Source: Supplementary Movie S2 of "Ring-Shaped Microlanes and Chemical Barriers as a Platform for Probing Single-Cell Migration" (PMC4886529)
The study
The authors confine single cultured cells to ring-shaped, fibronectin-coated lanes (mean radius 50 µm, lane width 20 µm) surrounded by cell-repellent PLL-PEG, track their nuclei, and measure how they migrate. In some rings a PEGylated, non-adhesive gap interrupts the lane as a chemical barrier.

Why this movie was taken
It is an example from the barrier experiments. One MDA-MB-436 breast cancer cell is filmed on a ring with a 13 µm wide gap; no drug treatment is mentioned. Grey is phase contrast; blue is the nucleus, stained with Hoechst 33342. The white outline is not explained in the paper but matches the ring lane, with the break at lower left matching the gap. Single panel, 10x objective, one image every 10 min; the printed clock runs from 00:00 to 28:00 h. Scale bar 20 µm.

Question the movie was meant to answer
How does a cell moving along the lane behave when it meets the PEGylated gap, and is its behaviour the same at each encounter?

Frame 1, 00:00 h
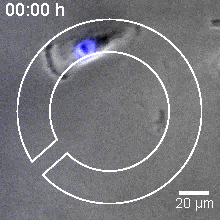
A single MDA-MB-436 breast cancer cell sits on a closed track where it can only go forward, turn back or stop. Fibronectin in the lane gives its integrins something to grip, while the surrounding PLL-PEG offers almost no adhesion. In migrating mesenchymal cells generally, Rac- and Arp2/3-driven actin polymerisation pushes out a lamellipodium, new adhesions anchor it, and Rho-driven myosin contraction pulls the nucleus and rear along. The 13 µm PEGylated gap tests that cycle: a protrusion reaching it should lose its footing, so the cell must either span to fibronectin on the far side or repolarise and retreat.

The cell is already spread and looks polarised. A broad, curved edge fills the lane on the side facing the nearer lip of the gap, and the body narrows to a tail on the other, about 65 µm end to end. This suggests counterclockwise travel toward the gap, still roughly 60 µm ahead, though one frame cannot prove motion. The Hoechst-stained nucleus is single and rounded, its dark spot probably a nucleolus, so the cell is in interphase. The bright inner flank cuts slightly across the ring's curve, probably because cortical tension pulls the unattached side straight, with some phase halo exaggerating it.

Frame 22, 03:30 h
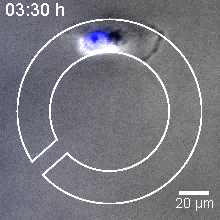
The cell has reversed direction well before reaching the gap, so this turn needs no contact with PEG and is probably a spontaneous repolarisation. It first confirmed the predicted counterclockwise run: the nucleus moved roughly 25 µm in about 70 min, then stalled while the front slowed to a halt, still some 35 µm short of the gap.

The former tail began ruffling at 01:10, just as the nucleus stalled, and by 01:30 its ruffle reached past the outer lane border. The old front faded and returned once, at 01:20–01:40, so two protrusions competed for about half an hour before it was lost. By 02:20 the tail had become a broad lamella and the old front had collapsed. Only then did the nucleus follow, travelling about 30 µm clockwise by 03:30. The rival lamella therefore arose before the old front failed. Rac-driven actin assembly probably took over at the old tail while Rho–myosin contraction shifted to the old front; neither is labelled here.

The cell now has a thin, wide front and a compact rear around the nucleus, whose phase-bright halo suggests thickening. The visible nucleolus argues against mitotic rounding.

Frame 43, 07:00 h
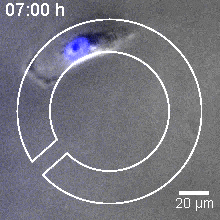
The cell reverses a second time, again far from the gap, which strengthens the case that its polarity switches spontaneously. Until 04:40 it keeps crawling clockwise: its lamella advances about 20 µm and the nucleus follows by a similar distance. At 05:10 the nucleus has stalled and a curved lamella has spread from the rear, although the old front still fills the lane. One image later, at 05:20, that front has thinned to a spike, still more than 100 µm of lane from the gap's far lip.

The new lamella is faint at 05:20 but clear again from 05:30 and broad by 05:50, while a remnant of the old front persists. The old front has largely withdrawn by 06:20, and the nucleus then moves counterclockwise, about 30 µm in all since 05:20. As in the first reversal, the rival lamella appears while the old front is still intact. It may therefore have drawn Rac activity or membrane away from that front, rather than merely filling in after it failed; neither is labelled.

The cell now has a wide front some 50 µm short of the gap and a drawn-out tail, probably still held by adhesions. Its weaker halo fits flattening, supporting the earlier non-mitotic reading.

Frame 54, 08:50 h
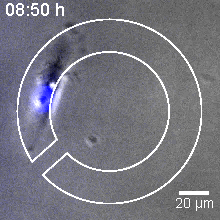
The cell makes its first real approach to the gap, and its front falters there. Until 08:00 it runs counterclockwise with a lane-wide lamella advancing about 30 µm, while the nucleus follows at roughly 30 µm/h. The front continues until 08:30, when its inner corner almost reaches the near lip. By 08:50 the broad edge is lost, leaving a faint, tapered process near the lip's outer corner; nothing visible spans the gap. Nuclear speed has roughly halved by then, though the nucleus still moves forward.

Probably, actin protrusions reaching the PEG cannot build integrin adhesions there, so the lamella loses support. The two earlier fronts failed without touching the gap, however, so coincidence remains possible. The cell body cuts farther inside the lane and the nucleus has elongated, fitting tension between the two ends. Faint structures widening the former tail at the outer border may be a new protrusion, but reversal is not yet shown.

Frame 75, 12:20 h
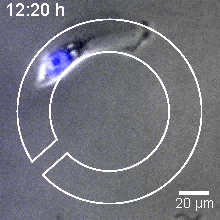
The cell makes its third reversal, now at the barrier, after a long contest between its two ends. The front's collapse at 08:50 was not final, but it re-forms only in flickers. At 10:00 a ruffling, lane-wide edge again lines the near lip; by 10:10 it has shrunk to the outer corner and by 10:20 it is gone, and nothing visible crosses the gap. At 10:40 a ruffle appears at the opposite end. That end is only a slender process at 11:10, with a separate ruffle on the outer flank, and becomes a broad lamella by 11:40.

Meanwhile the nucleus stays within about 7 µm until 11:40, probably because adhesions at both ends balance traction along a cell stretched to about 110 µm. The gap-side end then retracts roughly 40 µm by 12:20, and the nucleus moves about 27 µm clockwise and rounds up, fitting released tension and myosin-driven recoil.

The nearly three-hour stall outlasts the earlier turns and strengthens the case for PEG blocking advance, though this cell also reverses spontaneously.

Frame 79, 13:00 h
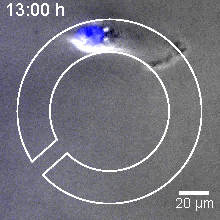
The cell has committed to its clockwise run away from the gap, and its two ends now advance in different ways. The leading lamella stays lane-wide with a ruffled rim and gains about 20 µm at a fairly even pace, as expected if actin polymerisation keeps pushing and new adhesions form on the open fibronectin ahead.

The nucleus and rear lag, then lurch: the nucleus covers only about 7 µm by 12:40, then roughly 20 µm in the next 20 min. A faint fringe trails toward the gap until 12:40 and is gone at 12:50, so the last rear adhesions probably held the body back until myosin-driven tension broke them. The cell accordingly shortens from about 85 to 70 µm.

Two phase-bright vesicles and a granular zone keep their place just ahead of the nucleus, suggesting that organelles and nucleus are carried forward together. No protrusion returns toward the gap, so this reversal is holding.

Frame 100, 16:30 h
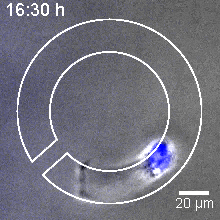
The cell now completes the long clockwise run it abandoned at 05:20 and approaches the gap from its other side. The nucleus covers about 125 µm in 3.5 h, and the lamella ends roughly 20 µm short of the far lip, not yet testing the PEG.

The front flickers without stopping the run. Around 14:10 the rear stretches into a slender process about 40 µm long while the outer flank ruffles; by 14:20 that tail has largely withdrawn. The front shrinks to a spike on the outer border at 14:20, spans the lane again at 14:30, narrows to a spike once more at 14:40, and is broad again by 14:50. The nucleus keeps advancing throughout. Losing the broad front is therefore not enough to cause reversal; probably a rival lamella must also establish itself at the rear, and none does here. The front also crossed the stretch where the 05:20 spike formed as a broad edge, so a fixed patch of poor fibronectin there is an unlikely cause.

The nucleus slows to about 25–30 µm/h while a tail persists, then nearly doubles its speed once it is gone, fitting rear adhesion as a brake. The compact, bright-rimmed rear suggests myosin-driven contraction.

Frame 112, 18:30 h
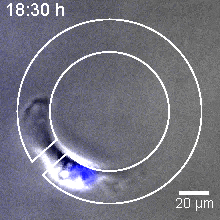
The cell now bridges the gap, so the PEG barrier is not absolute and its behaviour differs from the first encounter. The clockwise front reaches the lip between 16:50 and 17:10. A small ruffle extends over the PEG by 17:30, and ruffles span the gap by 17:50. By 18:10 a lane-wide rim has formed on the opposite lane, and it advances about 20 µm further by 18:30.

Actin polymerisation probably pushed a poorly anchored protrusion across 13 µm, until integrins caught fibronectin and the lamella regained traction. Partial PEG fouling by matrix or serum proteins is an alternative.

A thin tail and an outer-flank process appear at 17:10 and are gone by 17:30. The nucleus then lurches about 20 µm by 17:50, fitting rear release. Yet it slows again and remains about 20 µm short of the gap, so crossing is incomplete. The bright, thick body narrows across the PEG, probably under tension between its two footholds. Faint ruffling behind the nucleus may be a weak rival protrusion.

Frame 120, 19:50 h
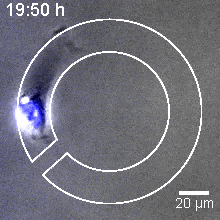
The cell completes its crossing, so the PEG gap lets the nucleus and rear through once the front has a foothold beyond it. The lamella keeps advancing, gaining about 30 µm by 19:20, while the nucleus creeps only some 10 µm to the near lip. The cell stretches to about 105 µm with its body still narrowed across the gap. A phase-bright vesicle enters the gap ahead of the nucleus.

The nucleus then jumps about 35 µm between 19:20 and 19:40. At 19:30 it straddles the gap, drawn out along the lane although the phase halo hides part of its outline, and by 19:40 it lies beyond the far lip. Only a thin process then trails over the PEG; by 19:50 the gap is clear and the cell is about 70 µm long. This slip-like release suggests that front traction built tension until the rear adhesions failed, with myosin contraction probably pulling the body over.

The ruffling behind the nucleus noted at 18:30 shrank by 19:00 without founding a rival front. Faint ruffling now near the lip could be tail remnant or new protrusion.

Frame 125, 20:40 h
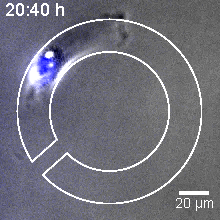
The cell settles into smooth migration beyond the gap, with its two ends in step. In 50 min the nucleus travels about 30 µm clockwise and the lamella advances about as far. The nucleus moves a fairly even 5–8 µm per 10 min, and the cell stays roughly 75 µm long. This contrasts with the stretch and slip at the barrier. On continuous fibronectin, new front adhesions can probably form about as fast as rear adhesions release, so little tension is stored; the absence of a long tail fits this.

The leading edge remains ruffled and lane-wide, slightly overreaching the outer border, where it probably cannot anchor well on PLL-PEG. The ruffling behind the nucleus persists and changes shape, but moves along with the cell, which fits a trailing edge better than a rival front. A phase-bright vesicle keeps its place just ahead of the nucleus. Crossing the PEG has therefore left no visible impairment of polarity or motility.

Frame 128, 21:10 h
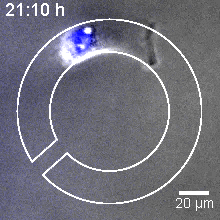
The cell keeps running clockwise on continuous fibronectin, but now contracts as it goes because its rear catches up with its front. The leading edge gains an even 7–9 µm every 10 min, about 20 µm in all. The nucleus covers nearly 30 µm, its steps rising from about 8 to 11 µm, so the cell shortens from roughly 75 to 60–65 µm.

The speed-up accompanies loss of the last tail: the faint ruffled fringe behind the nucleus shrinks to a short spur by 20:50 and is gone by 21:00, leaving a blunt, phase-bright rear. This supports reading that ruffling as a trailing edge, and fits rear adhesions acting as a brake that myosin-driven contraction overcomes. The change is gradual, unlike the lurch at the gap, so adhesions probably release in small steps.

The front becomes a straight ruffle across the whole lane, slightly overreaching both borders, suggesting that actin assembly pushes along its full width. No rival protrusion appears, so polarity looks secure.

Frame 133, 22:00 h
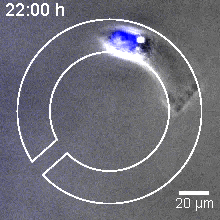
The cell keeps running clockwise, but its front now outpaces its body, so the shortening seen by 21:10 reverses. The lamella gains about 43 µm in 50 min at a fairly steady pace, while the nucleus covers only about 29 µm and the cell lengthens from about 60 to 75 µm. The nucleus's steps drop from about 11 µm to mostly 4–7 µm per 10 min. Forward actin assembly and nuclear transport are therefore only loosely coupled, and the body probably swings between compact and stretched phases even on continuous fibronectin.

The ruffle becomes patchy, clearest on the outer half of the lane at 21:40, then spans it again by 21:50; local loss of ruffling does not stop the advance. By 22:00 the nucleus is elongated along the lane, the rear tapers, and the outer flank draws in from the border with a bright rim, fitting lengthwise tension between the front and lingering rear adhesions. No rival protrusion forms, and roughly 125 µm of lane remains before the gap.

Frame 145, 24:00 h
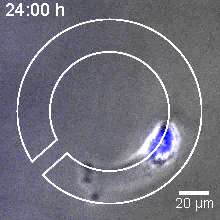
The cell runs clockwise for a further third of a lap without a reversal and is now approaching the gap from the side it crossed before. Its front gains roughly 14–20 µm every 20 min, about 100 µm in 2 h, and now lies some 20 µm short of the lip. A stable front–rear polarity with sustained actin assembly would produce this, so crossing the PEG did not impair persistence.

The nucleus covers about 95 µm less evenly. It slows to 10–12 µm per 20 min between 22:40 and 23:20, while a faint streak and then a short spur lie behind it. By 23:40 the spur is gone and the nucleus has jumped about 22 µm, again fitting rear adhesion as a brake. The streak could be debris.

The cell is now about 90 µm long. Its thick, bright-rimmed body cuts inside the lane and the nucleus straddles the inner border, probably because tension toward the distant front pulls the body along a chord. The front ruffle has broken into patches, but similar patchiness did not stop it earlier.

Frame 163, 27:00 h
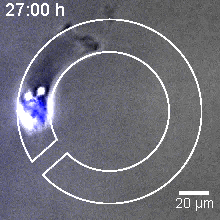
The cell crosses the gap a second time, again clockwise, so bridging the PEG was not a one-off. The front ruffle reaches the near lip by 24:30 and extends into the gap at 24:40. It is thinner at 24:50, and no ruffle is clear there at 25:00. At 25:10 it spreads over the PEG again, and by 25:30 it is on the opposite lane, then gains about 25 µm per half hour. The failed first reach suggests that a protrusion over PEG is unstable until integrins catch fibronectin beyond it.

The nucleus slows to about 7 µm from 24:30 to 25:00, while a thin tail persists and an outer-flank ruffle comes and goes without founding a rival front. Once the front has its foothold, the nucleus speeds up to roughly 30 µm per half hour. It passes over the gap between 26:20 and 26:30 in steps of 12–14 µm per 10 min, without the single large jump of the first crossing, and is beyond it by 26:40. New front traction and tail release could both contribute. The thick body spans the gap more broadly than before, perhaps helped by matrix left on the PEG.

The tally is now one reversal and two crossings. Both crossings started from the same side, so lane geometry cannot be separated from chance.

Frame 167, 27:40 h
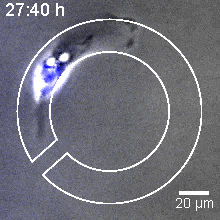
The cell keeps running clockwise after its second crossing and leaves a tail behind, so it has not yet fully let go of the fibronectin just beyond the gap. The front advances about 25 µm in 40 min, changing from an oblique ruffle to one that runs more squarely across the lane. The nucleus follows by a similar distance, in fairly even steps of 6–8 µm per 10 min, so actin-driven advance and body transport stay in step.

The rear is blunt until 27:10. A faint streak appears at 27:20 and by 27:40 is a thin process about 25 µm long, ending near where the cell's rear stood at 27:00. A few persistent rear adhesions probably hold membrane there as myosin contraction pulls the body away. The body narrows and cuts across the inner border, fitting lengthwise tension. The nucleus does not clearly slow, so a tail is not always an effective brake, as earlier notes implied. No rival protrusion forms.

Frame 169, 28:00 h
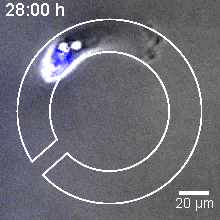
The cell releases its last hold near the gap and ends the movie still running clockwise, so its second crossing is complete. The 25 µm tail has shrunk to a short spur by 27:50 and is gone by 28:00, leaving a blunt, phase-bright rear. Probably the rear adhesions gave way and myosin-driven cortical contraction rounded the back.

The nucleus covers about 13 µm, its steps rising from about 5 to 8 µm, too small a rise to show that the tail was a brake. The front gains about 16 µm, so the cell body stays roughly 85–90 µm long. The front's ruffle becomes patchy at 28:00 without losing ground, and no rival protrusion appears.

The final answer is that this cell behaves differently at different encounters: one stall and reversal, then two crossings. The gap probably acts as a probabilistic barrier, but three encounters in one cell cannot separate chance from approach side or changed PEG.

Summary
This breast cancer cell moves by coupling a ruffling lamella, gripping fibronectin, to release of its rear. Actin assembly, integrin adhesion and myosin contraction probably drive this; none is labelled. Early on its polarity was unstable: it reversed twice without touching the gap, at about 01:10–03:30 and 05:10–07:00, each time as a lamella arose at the old rear while the old front was still present. Running counterclockwise, its front met the near lip from 08:30. There it faltered, re-formed briefly and failed again while the nucleus stalled, and by 12:20 the cell had reversed. It then ran clockwise to the end without reversing, covering about two laps (roughly 40 µm/h). It crossed the gap twice, the front reaching the far lane by 18:10 and 25:30 and the nucleus following by 19:40 and 26:40. The first nuclear crossing was an abrupt slip; the second was smoother. Elsewhere the body alternated between stretching and catching up as tails let go.

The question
The movie answers this partly. Behaviour was not the same at each encounter: the cell stalled at the lip and reversed once (08:30–12:20), then crossed twice (16:50–19:50 and 24:30–27:00). A crossing begins with a lamella establishing itself beyond the PEG; the nucleus and rear follow. The gap still resisted: at the second crossing the front reached over the PEG at 24:40, was gone by 25:00 and succeeded only on a second try. Endothelial cells likewise bridge small PLL-PEG gaps but often fail at larger ones (PMC7511357). The PEG therefore looks like a partial, probabilistic barrier. However, the reversal came from one side and both crossings from the other, two earlier reversals needed no gap, and the PEG may have changed with time. In the paper's other 13 µm barrier movie, a cell turned back five times, on both sides, without crossing, so the reversals there do not depend on approach side. Three encounters in one cell cannot give a crossing probability.

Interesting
1. The cell reversed three times by 12:20, then never again. It might have stabilised its polarity, or altered the lane by depositing matrix; kidney epithelial cells leave fibronectin and laminin footprints on such tracks, and migrate more persistently on lanes already covered with them (PMC8257581). The pattern is clear, but chance is possible. Testing: compare early and late reversal rates in many uninterrupted rings, stain for deposited matrix, and reseed used rings.

2. Losing the broad front did not always cause reversal. The front shrank to a spike at 05:20, and again at 14:20 and 14:40, but the cell turned only the first time, when a lamella had already appeared at the rear. Rival ends may compete for Rac activity or membrane; in neutrophils, membrane tension raised by one front suppresses others (PMC4900667). Confidence is moderate. Testing: image a Rac biosensor and activate Rac at the rear by light.

3. Phase-bright vesicles, not visible at 00:00, appeared from about 04:30, were small at 12:20 and large by 28:00. They stayed mostly on the nucleus's clockwise side, which trailed during the counterclockwise run and led afterwards, so their place did not switch with polarity. No division occurred in 28 h. Similar vesicles appear late in the other barrier movie. They could be macropinosomes, lysosomes or a response to Hoechst and its illumination; Hoechst can slow proliferation even at about 57 nM (PMC11468280). The enlargement is fairly certain, its cause is not. Testing: use dextran and LysoTracker, with unstained, unilluminated controls.

